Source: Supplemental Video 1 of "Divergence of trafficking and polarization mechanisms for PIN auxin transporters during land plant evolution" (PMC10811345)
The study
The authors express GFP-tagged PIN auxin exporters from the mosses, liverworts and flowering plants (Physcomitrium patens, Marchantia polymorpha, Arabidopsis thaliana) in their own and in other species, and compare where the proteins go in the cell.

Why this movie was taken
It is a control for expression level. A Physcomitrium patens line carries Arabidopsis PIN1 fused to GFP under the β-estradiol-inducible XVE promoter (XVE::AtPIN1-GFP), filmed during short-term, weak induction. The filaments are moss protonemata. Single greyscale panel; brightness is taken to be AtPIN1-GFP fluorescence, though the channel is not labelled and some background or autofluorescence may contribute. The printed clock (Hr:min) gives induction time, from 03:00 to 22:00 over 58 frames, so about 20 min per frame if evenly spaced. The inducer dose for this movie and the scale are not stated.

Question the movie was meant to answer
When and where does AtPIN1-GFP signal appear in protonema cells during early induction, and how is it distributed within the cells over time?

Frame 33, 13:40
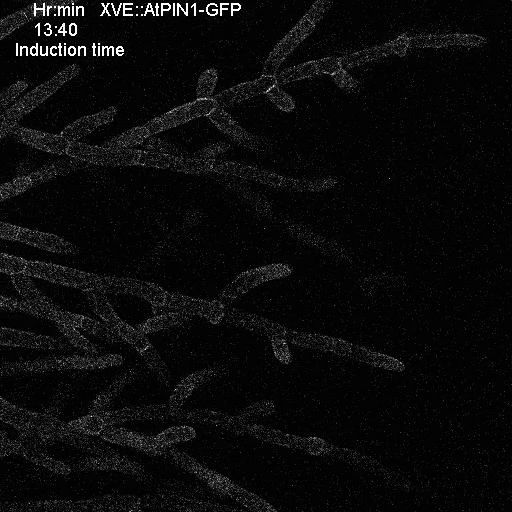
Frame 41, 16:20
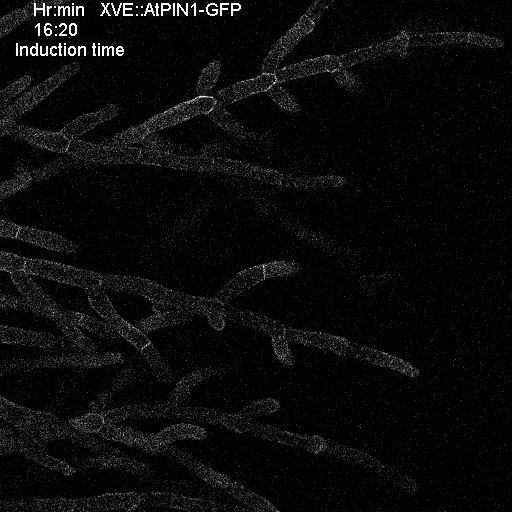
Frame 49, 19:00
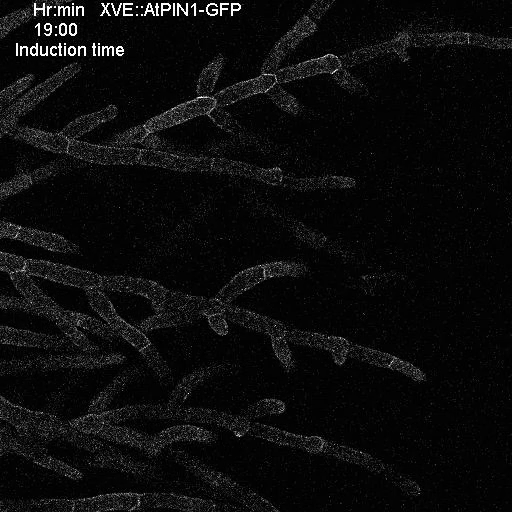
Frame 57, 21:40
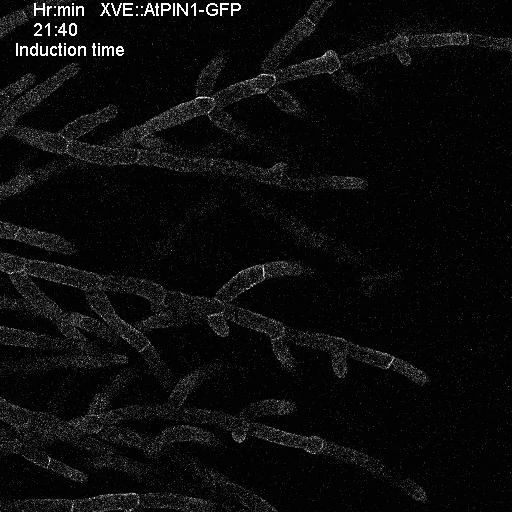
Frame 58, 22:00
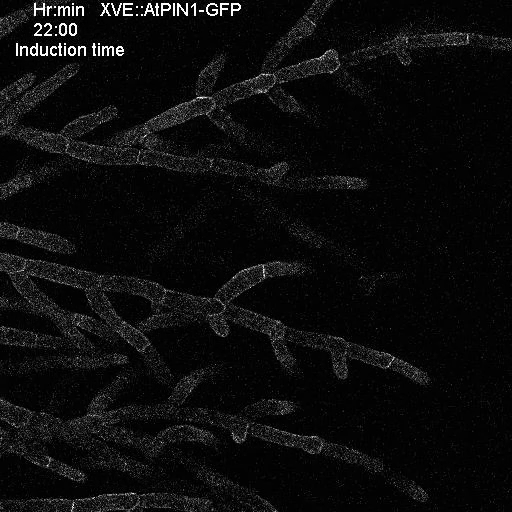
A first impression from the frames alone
Flank signal rises toward the distal end of each cell and drops just across the septum. Seen: outlines brighten toward the distal septum and fall abruptly in the next cell's basal end, repeating in neighbouring cells. Notes report 11 of 14 measured subapical cells with this bias late in the movie. Flanks are single outer membranes, and a filament tilting through focus should give a smooth gradient across septa rather than a resetting sawtooth. Inference: moss subapical cells may have a distal membrane domain that accepts a flowering-plant PIN at low expression, implying possible tipward auxin export. Branch bases at the same ends are a confounder.

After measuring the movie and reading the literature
Foreign auxin exporter brighter at cells' tipward ends
In one movie of moss making a little of a flowering-plant auxin exporter, the side outlines of 15 of 19 measured cells are brighter toward the end facing the filament tip and in two clear places dim again in the next cell, but the cell interior often brightens too, so this cannot be called sorting of the exporter.

The test that would settle this finding, a membrane marker in the same cells, was not filmed. What follows separates what is seen from what would need it.

A moss protonema is a row of cells that grows at its tip and branches from the tipward (distal) end of cells behind it. The source paper says Arabidopsis PIN1-GFP spreads evenly over moss membranes and offers this weak-induction movie as a control for overexpression. The first reader saw flanks brightening toward each distal septum and dropping just beyond.

That pattern is seen. Late in the movie, distal flanks of T4, T3 and T2 are 1.38, 1.70 and 1.72 times their basal flanks, from about 1 in frames 1-8. At two septa, T4>T3 and T3>T2, the flank falls about twofold although whole-cell brightness differs little. Across the field 15 of 19 cells are biased, three reversed, one flat. Treating filaments as the unit, the median is 1.38 [1.10-1.44]. The second filament shows no sawtooth.

Several measurements count against PIN polarity. The cell centre is also distally biased in 16 of 19 cells. Flanks exceed the centre's bias in only 11, and T3 is not one of them. The refocus at frame 33 lowered T4 from 1.61 to 1.22 and pushed M4, S1, L5 and M1 below 1, though T3 and T2 held. In the paper's Figure 3C, FM4-64 by eye brightens distal shoulders in PIN lines, and flanks drop at the septum even in wild type.

Growth and branching predict the bias fairly well. Ten of 11 branched cells have it. So do five of six unbranched cells whose distal end was built by tip growth during the movie. Two older unbranched cells, S2 and S3, do not, but they share one filament and S2 may branch below focus. I think more membrane, newer secretion and shape at the distal end explain most of it, with PIN1 following; that cause is inferred. A PIN-selective domain stays possible at about 15%.

The nearest opened work is the source itself, which judged polarity at apical tips. PMC10259512 places native PINA at the apical cell's tip and branch starts at the apical end of subapical cells. What is left as new is narrow: in this one movie, 'evenly distributed' does not describe most subapical flanks. A two-colour z-stack dividing PIN by membrane marker would decide why.

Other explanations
1. Distal membrane domain selective for AtPIN1 (about 15%). For: both flanks rise in T4, T3, T2; two clean resets; absent in frames 1-8; flank minus face rises in 13 of 19. Against: no bias in S2, S3, M1, L5; flank does not outdo face in 8 of 19, including T3; FM4-64 looks similar by eye. Needs a co-imaged marker; not available.

2. Optics alone, from tilt, focus or repeating joint shape (about 20%; very likely a contributor). For: refocus moves many ratios and flips some; distal width is larger in T4 (1.14) and T2 (1.18); face steps at septa. Against: a smooth tilt cannot reset at T4>T3 and T3>T2; T4's face falls (0.79) while its flanks rise; T3's width is unchanged (1.00); the early signal was unbiased. A z-stack would be needed to exclude repeating joint shape.

3. Cell-to-cell expression differences (under 5% for T4>T3 and T3>T2). For: accounts for about half of T2>T1. Against: whole-cell ratios 1.13 and 1.04; cannot make a within-cell gradient.

4. Branch septa counted as flank (under 5% as sole cause). For: the brightest peaks at 0.85-0.9 in T3 and T4 are largely branch-base membrane. Against: excluded from the windows; 5 unbranched cells are biased.

5. Marking of a future branch site before outgrowth: not established. T2's upper flank rose 32 to 106 over frames 30-42 before an obvious bulge at 55-58, but the edge moved outward at the same time (8.8 to 11.5 px); M3 rose while swelling; S1 and M5 show no lead.

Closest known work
Nearest: PMC10811345 (source; opened). Same line and movie; calls AtPIN1-GFP nonpolar, judged at apical cell tips. New here: the measured subapical flank bias in 15 of 19 cells of its own movie, cause untested.

PMC10259512 (passages opened): native PINA-EGFP restricted to the apical cell's tip; wild-type branches start at the apical end of subapical cells. Same: polarity and branch position at the tipward end. Differs: native PIN, apical cell; no subapical flank gradient in passages read.

PMC10813580 (passages opened): ROP4 falls off from the apex along the flank of tip-growing protonema cells. Differs: another protein, apical cells. It cites Yi and Goshima 2020 on branching, which I did not open.

PMC4251699 (passages opened): moss PIN polarity in leaves by immunolocalization. PMC8031463 (passages opened): Sec5 at the plasma membrane; no such gradient in passages read. PMC9363823 (opened, no moss match).

Searches returned no report of a foreign PIN with distal flank bias in subapical moss cells; they cover open titles and abstracts only.

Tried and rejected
- Smooth tilt as sole cause: rejected by resets at 2 septa and by T4's opposite flank and face trends. Repeating joint shape not excluded.
- Expression differences: rejected at those 2 septa, accepted for about half of T2>T1.
- Branch collar alone: rejected; 5 unbranched cells biased, narrower windows keep it.
- Universal distal bias: rejected by S2, S3, M1, L5.
- Flank always exceeding face: rejected, 11 of 19.
- Signal leading bulging: not established.
- Measuring FM4-64 in figures: files not reachable from the sandbox; by eye only.

